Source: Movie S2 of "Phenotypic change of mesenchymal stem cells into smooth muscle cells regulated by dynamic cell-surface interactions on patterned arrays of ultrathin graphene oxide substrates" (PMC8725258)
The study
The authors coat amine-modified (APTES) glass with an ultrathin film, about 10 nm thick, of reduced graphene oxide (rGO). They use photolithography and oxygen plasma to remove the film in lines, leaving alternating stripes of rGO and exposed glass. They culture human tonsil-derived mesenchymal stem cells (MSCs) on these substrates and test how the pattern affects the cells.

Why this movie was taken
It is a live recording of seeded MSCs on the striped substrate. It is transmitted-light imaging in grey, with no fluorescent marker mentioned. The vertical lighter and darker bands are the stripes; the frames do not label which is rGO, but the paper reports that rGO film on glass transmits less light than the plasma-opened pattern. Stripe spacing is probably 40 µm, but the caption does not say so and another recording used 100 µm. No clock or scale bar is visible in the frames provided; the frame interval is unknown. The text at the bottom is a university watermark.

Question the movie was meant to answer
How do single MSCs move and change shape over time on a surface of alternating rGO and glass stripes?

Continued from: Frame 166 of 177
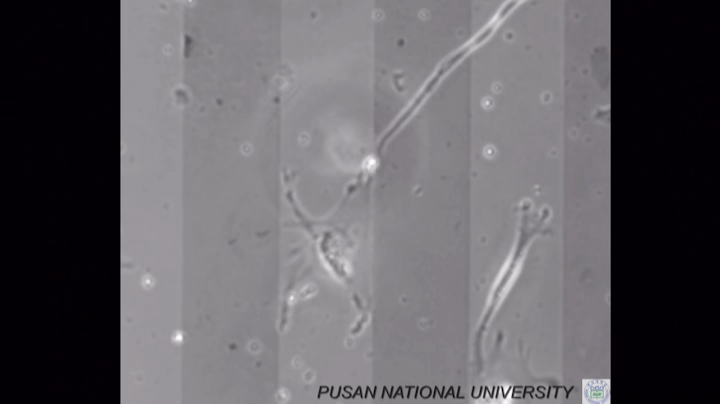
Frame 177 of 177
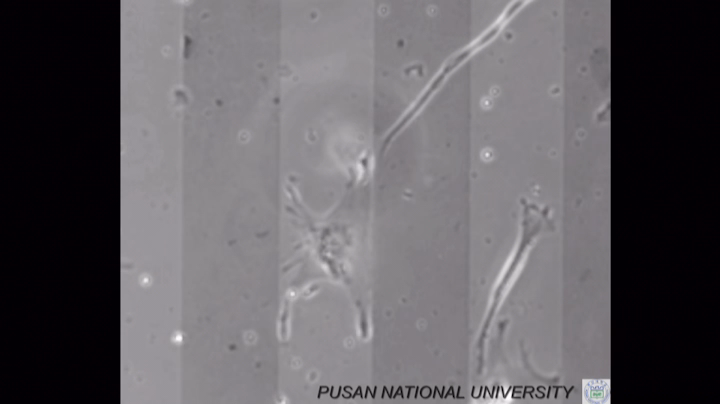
The first cell ends the recording flattening and stretching along both borders, its body no longer advancing. That compact body opens into a wider, grainier star, probably as central tension eases or shifts onto radiating bundles. The fine spikes toward the border persist, but whether they are filopodia or retraction fibres remains open.

At the rear, the knob-side hooked foot straightens into a blunt process along its border and the opposite tail lengthens slightly, so both lie parallel beneath a smooth arch, as expected of a tensed edge between two anchored legs. At the front, the knob's sphere opens into short parallel ridges, then gathers into a bright fold. The fibre's end has moved clear of it, so this fits either cycling ruffles or recovery after a touch. The other corner draws back slightly and forks.

The neighbour's two-pronged tip fills into a blunt, spiked fan, probably lamella advancing between the prongs. Both cells remain within their stripes. The first cell has moved its body about two-thirds of a stripe width along the stripe since the start, mostly early, and then stretched; preferential edge anchoring and poor adhesion beyond remain unseparated.

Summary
A stem cell moves by actin-driven protrusion, adhesion through integrins and myosin II contraction. None of these is labelled, so their roles are inferred. The main cell starts spread within one lighter stripe, probably glass (frame 1). By frame 50 its edges bow inward between corners at the stripe borders, as in a tensed cell with anchored corners. Corner ruffles repeatedly fold and re-form, while rear tails retract and regrow.

Against fixed specks, the body advances about two-thirds of a stripe width along the stripe. It moves from the first steps, most of the distance is covered by frame 94, and it has essentially stopped by about frame 128. The front corners keep advancing throughout, by about one stripe width. Rear retraction shortens the cell to about its starting length near frame 106; then the front outruns the rear and the cell ends roughly 1.5 times as long.

The neighbour starts compact, begins to flatten around frames 52–62, becomes a spindle by frames 116–125, and ends with a fan-shaped front (frame 177). The file holds only about 30 separate images, each repeated for several frames at an unknown interval, so speeds cannot be calculated.

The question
The movie answers it partly. The main cell migrates slowly along its stripe, changing from a broad fan (frame 1) to a four-cornered, concave shape (frames 50, 94) and then a longer, star-like one (frames 141, 177). The neighbour changes from compact to an oblique spindle (frames 94, 141, 177). Both stay within lighter stripes, and their processes meet borders without clearly crossing.

Chance landing is an unlikely full explanation. In the paper's other cell recording, Movie S3, rounded cells lie on both kinds of stripe early (at its frame 60, about 6 on lighter, 7 on darker, 8 at borders), but most compact cells are on lighter stripes by frame 180 (15, 2 and 1). Spread cells there are mostly long and aligned, although a few processes cross darker stripes by the end. That supports selective spreading on the lighter surface, but not its cause. Stripe identity also matters: fibroblasts on a related graphene oxide pattern favoured the film over bare glass (PMC6189709), the opposite of what these cells do if lighter means glass. Different chemistry, plasma-treated glass or a wrong stripe assignment could explain that. Two clearly followed cells, unlabelled stripes and no unpatterned control limit the conclusion.

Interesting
First, the main cell's lasting holds sit at stripe borders, with inward-curved edges between them (frames 50, 94, 141). Adhesions may concentrate there. I am fairly confident of the geometry, less of the cause: on micropatterns, other cells form such arcs by balancing edge and surface tension, and still do so without myosin IIA (PMC8391736), so the curve alone does not measure myosin activity. Paxillin imaging, adsorbed-fibronectin mapping and a myosin II inhibitor would test adhesion, ligand and tension separately.

Second, the cell shifts from translocation to elongation after about frame 106, when its front outpaces its rear. Rear release may become limiting, perhaps through stronger adhesions. Endothelial cells on narrow adhesive lines include a highly elongated class with little net migration (PMC9626447), so this may be a general state. The shift is clear in this cell, but the mechanism is a guess. Tracking many cells with timestamps and paxillin turnover, with and without calpain inhibition, would test it.

Third, two cells in equally wide stripes adopt different shapes: one spans both borders, while the other is oblique (frames 141, 177). Stripe width alone may not set shape; time since spreading, cell size or cell state may matter. Confidence is low with two cells. Following many cells from attachment, with volume and lineage markers, would separate these explanations.

